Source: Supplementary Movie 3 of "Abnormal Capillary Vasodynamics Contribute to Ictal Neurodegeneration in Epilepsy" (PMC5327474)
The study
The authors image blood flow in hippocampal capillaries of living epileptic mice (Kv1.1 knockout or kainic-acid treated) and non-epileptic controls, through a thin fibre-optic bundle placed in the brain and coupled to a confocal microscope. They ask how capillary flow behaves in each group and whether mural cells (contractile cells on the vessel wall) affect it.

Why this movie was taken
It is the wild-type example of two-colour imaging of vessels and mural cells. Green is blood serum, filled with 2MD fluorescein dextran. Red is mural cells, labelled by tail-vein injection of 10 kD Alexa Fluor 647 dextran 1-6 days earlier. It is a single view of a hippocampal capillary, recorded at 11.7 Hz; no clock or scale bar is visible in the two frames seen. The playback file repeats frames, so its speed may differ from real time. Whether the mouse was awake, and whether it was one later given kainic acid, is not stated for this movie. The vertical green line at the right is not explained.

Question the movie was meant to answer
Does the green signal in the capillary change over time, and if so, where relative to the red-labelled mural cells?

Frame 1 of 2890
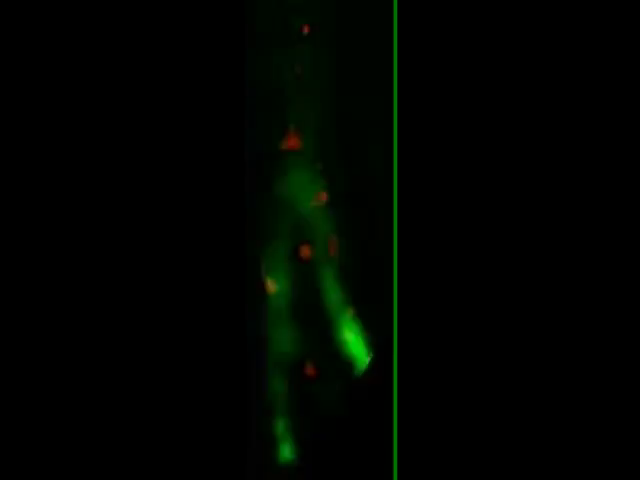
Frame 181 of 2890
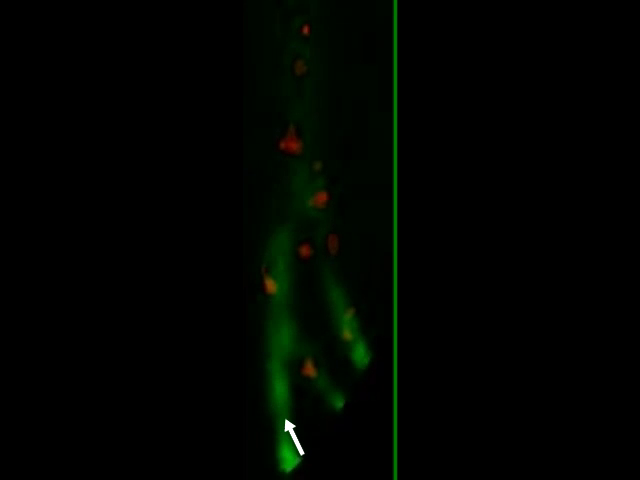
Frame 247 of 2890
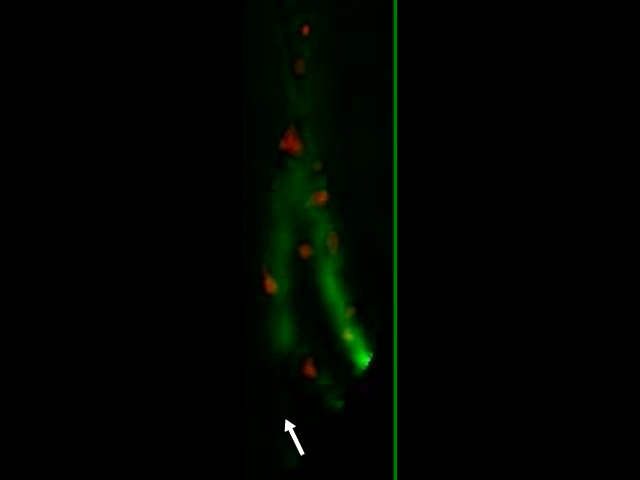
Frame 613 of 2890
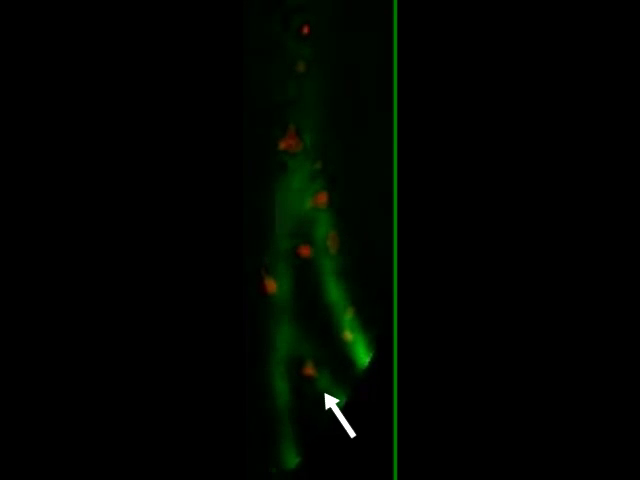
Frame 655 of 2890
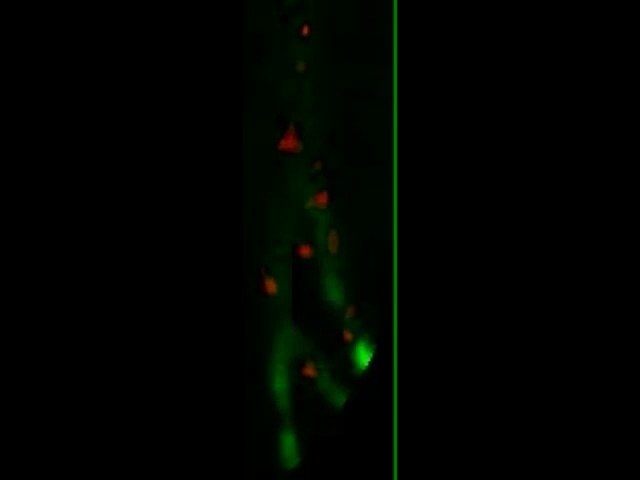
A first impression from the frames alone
The stop site looks weak before it closes and more evenly filled after it reopens. The frames show a dim, broken or narrow plasma column at this level before either lasting closure (1, 165) and again between them (655, 660, 721), although plasma lies above and below it in several of these frames. Both far-stretch closures then begin here. After the reopening near 2581, the column usually runs through this level without a break (2587, 2722, 2804). By inference, something at this point hindered flow throughout, such as an adherent white cell or a slight mural narrowing, and its removal restored the lumen. Loss of plasma diversion into the thin segment, or the focus drift seen in the labels, could also explain the improvement.

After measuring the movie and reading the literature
Branch beyond a fork refills brighter after unblocking
In one brain capillary, the stretch beyond a small fork was brighter and less interrupted after a long blockage cleared, but the dim spot at the fork stayed in place, so the movie does not show that a local obstacle was removed.

A capillary branch in a wild-type mouse hippocampus stops twice at a fork with a thin side segment, then reopens near frame 2581. The first reader saw a weak stop site that was restored, and inferred that something was removed.

What is seen, in this one vessel and one reopening: the stretch beyond the fork is brighter in 60 of 60 later frames than the early median. Breaks at the stop fell from 12 of 53 to 3 of 60 frames. The dip at the stop is somewhat shallower, 0.74-0.75 of its flanks before and 0.84 after. Both closures clear plasma below this level.

The local reading is not supported. The dip stays at the same row in all three periods. A dip away from any stop becomes shallower too. Integrated stop brightness relative to the stretch beyond it is unchanged, with 31 of 60 later frames above the early median. The column is not wider at the stop, early gaps are as common beyond it, 5 of 53 each, and the dip deepens again late in the movie. A peak measure does favour some local gain, in 44 of 60 frames, so the question is not closed.

My own first mechanism, that the dark thin segment stopped taking plasma, failed its direct test. In early frames the far stretch was as bright when the thin segment was lit as when it was dark, and the correlation was zero or positive. Only a slow, lasting redistribution remains possible. Nor is brightening strictly confined beyond the fork: by the peak measure the upper stretch brightens too, in 57 of 60 frames. The right branch was dimmer in the first period, though equal in the second and last. With the sideways shift and fading red labels, an imaging change is as likely as altered supply. Cell identity, wall diameter, flow speed and depth are untested and cannot be tested here.

Figure 4I-R shows the early side segment and later continuous column without measuring the site, and the supplement names leukocyte blockages for this movie. Repeated stalls in particular capillaries are known, as are blocks near pericytes and red-cell lingering at forks. The four other movies opened offer no comparable event. What is left is one vessel's change in filling, with the cause open; labelled leukocytes, a z-stack and raw data would be needed.

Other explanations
(a) Imaging change (plane drift, lateral shift, display scaling, compression); about 35%. For: column moved 3-5 px, red labels faded several-fold, control dip at y306 changed too, peak measure brightens above the fork (57/60). Against: right branch B and C agree (67.4, 68.4), y283-298 near unchanged. Red fading may be bleaching or focus; cannot be separated.

(b) Persistent partial obstacle at the stop (adherent white cell or slight mural narrowing), removed at reopening; about 20%. For: both closures stop here; breaks 12/53 vs 3/60; peak stop/far rises in 44/60 C frames; authors name leukocyte blockages for this movie. Against: dip stays at the same row; wide stop/far 31/60, i.e. chance; no narrower at y360; gaps equal at y389; dip deepens again late in C.

(c) Chance or autocorrelation with one reopening and 53-56 pre frames; about 10%. For: small differences at the dip (p near 0.01, CI nearly touching zero, nine levels tested). Against: 60/60 for the far stretch, though in one uninterrupted run.

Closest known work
Nearest opened: PMC10495839 (passages). A subset of cortical capillaries stalls repeatedly; neutrophil adhesion is suggested. Same: repeated stops in one segment. Differs: cortex, two-photon, no before/after filling profile in the passages read. 
PMC11537984 (opened, passages): blocks by leukocytes and other cells near pericyte somata in Alzheimer-model mice; neutrophils larger than the lumen where they stall. Differs: disease model, labelled cells, no post-release profile in the passages read.
PMC13351919 (opened, passages): red cells linger at bifurcation apices in vivo; intermittent voids follow. Differs: no closures.
PMC8962364, PMC6750893, PMC7571285 (not opened, listings only): pericyte loss and stalling; red cells at bifurcations.
Left as new: only a single-vessel description of brighter, less interrupted filling beyond a fork after a second closure cleared, cause unknown.

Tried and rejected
Fixed narrow strip along a centreline fitted to C gave a roughly two-fold rise at the stop; the column had moved 3-5 px, so wide-band and moving-peak measures replaced it. Dropping frames on an assumed 6-fold repeat was abandoned. Diversion, my earlier leading mechanism, was tested against the far stretch and came out against, so its weight was cut. Claim that the right branch is constant was narrowed (A lower). Transit lag: weak. Arrows drawn at y418-442 contaminate some A frames, so the dip, gap and far-stretch measurements end by y417.

